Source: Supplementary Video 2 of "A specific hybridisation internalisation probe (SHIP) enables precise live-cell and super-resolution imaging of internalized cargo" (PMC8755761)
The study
The authors adapt a DNA-probe internalisation assay, until then used mostly in flow cytometry, to microscopy. Their model is antigen uptake through the B cell receptor in A20 D1.3 mouse lymphoma B cells, which express an IgM receptor. Anti-IgM antibody serves as surrogate antigen.

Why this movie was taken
It is the later-stage live-imaging test. Cells on a fibronectin-coated dish were stained on ice with two anti-IgM antibodies, then kept at 37 °C for 20 min before recording. Left panel: Alexa Fluor 488 anti-IgM, the control without a DNA probe. Right panel: anti-IgM carrying a single-stranded DNA probe with ATTO 647N, same field. About 50 s into the recording (clock near 20:50), a complementary DNA strand carrying a dark quencher was added to the medium without stopping acquisition. Spinning disk confocal, one optical slice, one frame every 5 s; clock (min:s at 37 °C) runs 20:00 to 24:20. Colour shows intensity (Turbo: blue low, red high). Scale bar 5 µm.

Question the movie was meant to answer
How does each antibody signal behave, at the cell edge and inside the cell, before and after the quencher strand is added?

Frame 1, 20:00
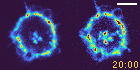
The antigen receptors of this B cell are carrying antibody from its surface into internal compartments. In B cells generally, anti-IgM cross-links the IgM receptors, which signal, cluster and are taken up by clathrin-mediated endocytosis and also by an antigen-induced, clathrin-independent route that needs endophilin A2 (PMC8419706). Endosomes then deliver the cargo for processing and presentation on MHC class II.

After 20 min at 37 °C, uptake is under way but incomplete. Both antibodies still outline the plasma membrane in uneven patches, consistent with clustered receptors, and faintly label a thin process and membrane folds. Deep in the cytoplasm, a small group of spots carries both labels, so the two antibodies have probably reached the same endosomes. In this cell line, antigen gathers in a perinuclear cluster and its larger vesicles lie near the microtubule-organising centre (PMC10649364), so this group may be that cluster forming. The DNA-probe antibody also marks smaller spots nearby and just beneath the membrane. Its inner spots rival its rim, whereas those of the Alexa 488 antibody are weaker than its rim; separate display scaling, dye behaviour or antibody differences could contribute, so this alone does not show greater uptake.

One optical slice cannot prove that a spot is sealed off from the medium. The quencher strand will test that: it should hybridise to exposed probe and darken it, while membrane-enclosed probe should stay bright. The Alexa 488 antibody, lacking DNA, controls for bleaching, movement and focus.

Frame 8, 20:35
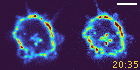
The B cell keeps remodelling its surface and moving endosomes while most labelled receptor stays where it was, giving a baseline before the quencher arrives. Both antibodies still mark the rim and the central spots without general fading, so bleaching is minor over these 35 s.

The central endosomes shift by fractions of a micrometre between frames but stay grouped. A spot to one side of the group becomes brighter in the DNA-probe signal as dimmer neighbours disappear; cargo may be gathering there, by fusion or clustering, though vesicles can also leave the slice. From about 20:20 a separate small spot persists in the cytoplasm, faintly carrying Alexa 488 too, while another remains just beneath the membrane. No spot can be followed pinching off from the rim.

Outside, a faint, broad protrusion spreads from one flank by 20:20, probably actin-driven, and the pointed opposite edge draws in. Both antibodies intensify along the same upper-flank stretch, suggesting receptor patches coalescing or membrane folding there.

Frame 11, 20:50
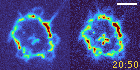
The B cell keeps reshaping its surface, and the DNA probe on its receptors is not yet detectably quenched. The DNA-probe rim is still strong at 20:50; the top patch weakens somewhat, but the flank patch intensifies, so the quencher has probably not yet reached and hybridised with the exposed strands.

That upper-flank patch thickens in both antibodies, and a thin process rising from its end becomes clearer in Alexa 488. Shared brightening points to folded membrane or gathering receptor, perhaps at the base of an actin-supported protrusion. Just below, the edge draws inward, while a faint ruffle spreads over the top.

Among the central endosomes, a second DNA-probe spot appears beside an existing one at 20:40, and the two touch by 20:50; docking or fusion is possible, but so is overlap. The spot beneath the flank membrane fades, perhaps leaving the slice. Haze from 20:45 also covers cell-free areas, so it does not show antibody entering the cytosol.

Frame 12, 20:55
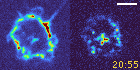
The quencher strand has reached the B cell and hybridised with exposed probe, separating surface antibody from enclosed antibody within one 5 s interval. The DNA-probe rim collapses around the whole cell, while Alexa 488 still outlines the membrane, including the strong flank patch. Receptors therefore remain at the surface; bleaching, focus loss or sudden uptake cannot explain the darkening.

The central endosomes keep most of their probe signal, as does the lone cytoplasmic spot, so their antibody is probably sealed from the medium. The group's dim side arm weakens, perhaps through movement or loss of out-of-focus surface light.

Discrete spots remain along the flank and lower edge, previously hidden by the bright rim. They may be endosomes just beneath the membrane, but incompletely quenched receptor clusters or folds are possible; persistence will help distinguish these. A spot just inside the flank sits where I thought one was leaving the slice, so it probably stayed.

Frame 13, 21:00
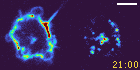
The B cell's exposed probe is now almost fully hybridised and dark, so quenching took one to two frames, much faster than uptake. The last faint DNA-probe outline breaks up, while Alexa 488 still marks the rim, blebs and a sharper thin process. The haze also clears from cell-free areas in both channels, so part of the slight dimming is lost background.

The central endosomes keep their two strongest spots. Their upper arm and the lone cytoplasmic spot weaken; Alexa 488 also dims in the central group, so movement within the slice could explain much of this without quencher entry.

Near the lower edge opposite the flank patch, a spot pair just inside the rim keeps its probe, and Alexa 488 labels part of it. The brighter rim cluster beside it has little probe left, which favours endosomes beneath the membrane. The flank spots also persist, but they overlie the dense receptor patch, so sheltered folds or incomplete quenching remain possible.

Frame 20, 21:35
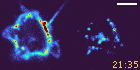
The B cell holds two stable antibody pools: exposed probe stays hybridised and dark at the rim, while enclosed cargo keeps its probe and moves. A thin-walled bulge swells about 2.5 µm from the lower flank by 21:25, probably a pressure-driven bleb. Alexa 488 shows receptor on its membrane, but the probe leaves no continuous outline there, while the denser receptor line stays at its base. Another broad protrusion widens opposite.

The central endosomes brighten and rearrange around 21:10, then dim by 21:35. Alexa 488 dims there too, favouring movement through the slice over quencher entry. Near the lower edge, the spot pair separates: one, still carrying both antibodies, nears a neighbouring spot as the other shifts outward. Two probe spots at the opposite protrusion's base also brighten and part.

The flank spots persist just inside the dense patch, which argues against slow, unfinished hybridisation. They are probably endosomes, though membrane pockets closed to the strand remain possible.

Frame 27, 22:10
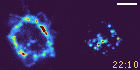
The B cell keeps its exposed probe dark while blebbing on several sides: about 75 s after quenching, Alexa 488 still outlines the membrane but the probe shows no continuous rim.

The lower-flank bleb shrinks against the cell body, and the opposite protrusion draws in as its Alexa 488 edge thickens, probably because slack membrane is gathered, perhaps by actomyosin recoating it. New thin-walled bulges swell on the upper side from 21:50, at the lower edge by 22:00 and beside the dense patch by 22:05. The thin process beside that patch is still sharp at 21:55 and gone at 22:00.

The central endosomes fade in both antibodies until they almost vanish at 21:55, return faintly at 22:00 and are bright again by 22:05, as spots on the opposite side disappear. Over the same 10 s the cell's outline in the slice shrinks by about 15%. Such a coordinated change suggests that the cell or the slice shifted in height, not a burst of uptake; the recovery shows that the earlier dimming was not quenching. The thin process may have left the slice in the same shift, though fast retraction is possible. The lower spot pair loses most probe by 22:00 while Alexa 488 persists nearby; fusion with the surface is possible, but the shift could also explain it.

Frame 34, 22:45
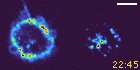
The B cell rounds up while its enclosed antibody stays protected, almost two minutes after quenching. Its pointed corners draw in by 22:30 and its rim smooths, suggesting that cortical actomyosin is evening out tension. The dense receptor patch on the flank shortens meanwhile, its brightest stretch shrinking by about a third, so clustered receptor is probably spreading along the membrane, being taken up or leaving the slice. Blebbing continues: the lower-edge bulge sinks back by 22:30 and the upper one shrinks and loses its clear lumen by 22:45, while new ones appear on the lower flank by 22:25 to 22:30, beside the dense patch at 22:35 and on the opposite side at 22:45.

A thin process sharpens by 22:30 about 3 µm from the dense patch, close to where one stood at 20:00. It is not the process that rose from the patch, which does not return.

The two strongest central endosomes keep both antibodies at matching positions, while smaller satellites join them or leave the slice. As the lower-flank rim moves outward, a probe spot there stays put, now about 1 µm inside; others lie inside the dense receptor patch. This strengthens the case for endosomes over unquenched rim receptors, although one slice cannot exclude deep membrane pockets.

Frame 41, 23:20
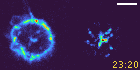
The B cell carries probe-protected antibody inward from the flank, settling an earlier doubt, while the dense receptor patch there loosens. Until 22:55 its flank spots sit about 1 µm inside the patch. By 23:00 one has split off inward, and by 23:10 a second has followed; both end roughly 2 µm or more from the rim, with a faint Alexa 488 spot among them. The rim shifts outward meanwhile, but the spots also close on the central endosomes. They are therefore most likely true endosomes, not rim receptors or shallow folds. Micrometre steps within about 10 s, followed by pauses, suggest dynein-driven transport along microtubules, although neither is labelled.

The brightest stretch of the patch roughly halves, and the Alexa 488 rim as a whole loses about a fifth of its brightness by 23:15, then levels off. Bleaching at constant exposure should not stop, so receptors have more likely spread, been taken up or left the slice.

In the central group, the lower endosome loses its lead and stretches toward its two brighter neighbours, perhaps exchanging cargo or tilting out of the slice. The bleb beside the dense patch retracts by 23:00, another opposite it fills in after 23:10, and a new one swells beside the upper edge. Alexa 488 marks their membranes, but the probe still gives no continuous rim.

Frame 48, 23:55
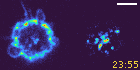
The B cell moves protected endosomes outward as well as inward, so my earlier picture of steady inward transport was too simple. From 23:30 a spot on the flank carrying the DNA probe, and at first clear Alexa 488, heads outward, reaching the dense receptor patch by 23:50. It keeps its probe beside the membrane, so its cargo has probably not been exposed. A faint probe trail behind it at 23:45 could be a tubule or a row of vesicles. On the opposite side, a spot drifts about 1 µm inward. Opposing motors could explain this two-way traffic.

The lower central endosome compacts and regains its brightness by 23:30 in both antibodies, making earlier tilting out of the slice likelier than cargo loss.

A bleb about 3 µm wide swells within one 5 s interval at 23:45, and another rises beside the thin processes after 23:50, while the upper bleb opposite the flank shrinks over about 20 s. Fast swelling and slow retraction fit pressure, then actomyosin repair. Their Alexa 488-labelled membranes still lack a continuous probe outline.

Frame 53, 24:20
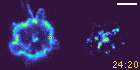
The B cell still keeps its two antibody pools apart, about 3.5 min after quenching. The densest receptor cluster at the flank brightens in Alexa 488 by 24:20 but has no matching probe spot, so abundant surface antibody stays dark. Since receptors taken up after quenching should carry darkened probe, the bright spots mostly report cargo enclosed before the strand arrived.

The lower central endosome dims further to 24:10 to 24:15, stretches, then partly brightens as it resolves into two beads at 24:20, suggesting tubulation or division, or overlapping vesicles separating. The main pair blurs at 24:15: its probe peak drops by more than a quarter, but the summed probe of the group does not fall, so the signal has spread by movement or defocus and the strand has not visibly entered. Alexa 488 in the pair strengthens by about half from 24:05 to 24:20. Newly arriving cargo with darkened probe would do this, though a change of slice could too.

Near what is left of the dense patch, the outward-moving endosome stays bright for 25 s beside a strengthening companion, suggesting no exposure to the medium. By 24:20 a chain of spots links it toward the centre, perhaps vesicles on a shared track.

The large bleb's outer wall draws inward after 24:10, while the one beside the swaying thin processes persists.

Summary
This B cell binds anti-IgM at its surface, clusters its IgM receptors and carries some of the antibody into endosomes; in B cells generally, such cargo goes on to MHC class II loading. By 20:00 both antibodies mark the patchy membrane and a central endosome group, probably near the microtubule-organising centre. Until 20:50 the probe rim persists while receptor gathers at one flank. At 20:55 the quencher strand hybridises with exposed probe and the rim collapses, falling to about 5% of its former level by 21:00. Alexa 488 shows that the receptors remain there. Central and peripheral spots keep their probe, consistent with enclosed cargo. The flank patch is largest near 21:00 and has dispersed almost completely by 24:20. The cell blebs repeatedly, rounds by 22:45 and shuttles protected endosomes inward around 23:00–23:10 and outward at 23:30–23:50. The central endosomes nearly vanish at 21:55 and return by 22:05 in both antibodies, as the slice or cell shifts. At 24:20 the two pools remain distinct.

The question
The movie answers this clearly for the cell edge and mostly for the interior. Before the quencher (20:00–20:50), both antibodies mark rim and endosomes. Between 20:50 and 21:00, the DNA-probe rim disappears while Alexa 488 remains, excluding receptor loss, focus change or sudden uptake. From 20:55 to 24:20 the probe signal is confined mainly to internal spots, whereas Alexa 488 stays dominated by the surface, its weaker endosomes harder to see. Exposed antibody is thus silenced and enclosed antibody spared. The late blurring of the central probe (24:15) spreads the signal without lowering its sum, so it gives no sign of quencher entry. In the companion recording at 10 min, another cell's rim also collapses within one frame, leaving fewer internal spots. Limits remain: one slice, no non-complementary strand and possible closed membrane pockets.

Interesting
First, receptor crowds into a flank patch beside a thin process (20:55–21:35), with protected spots just inside; the patch then shrinks, fastest between 22:25 and 23:15, as those spots move deeper. It may be an uptake hot spot, but lateral spreading or a change of slice would look similar. Confidence is low to moderate, since no scission was seen. Labelled clathrin, endophilin A2 or dynamin in fast volumetric imaging would test this.

Second, expanding blebs carry thin Alexa 488 outlines while dense receptor often stays at their base (21:35, 24:20), suggesting that clusters are held by the cortex. Confidence is moderate; stretched membrane could also dilute receptor. A general membrane dye, labelled actin and blebbistatin would help, as would unstimulated cells to show whether antibody or handling drives blebbing.

Third, protected endosomes move both ways, and one waits beside the membrane without darkening. Other work in this cell line describes antigen endosomes at the periphery that may begin processing before cargo gathers at the centre (PMC10649364); local sorting or recycling is also possible. The movement is fairly certain, its purpose is not. Rab11, MHC class II and LAMP1 markers, nocodazole and dynein inhibition could distinguish the routes.

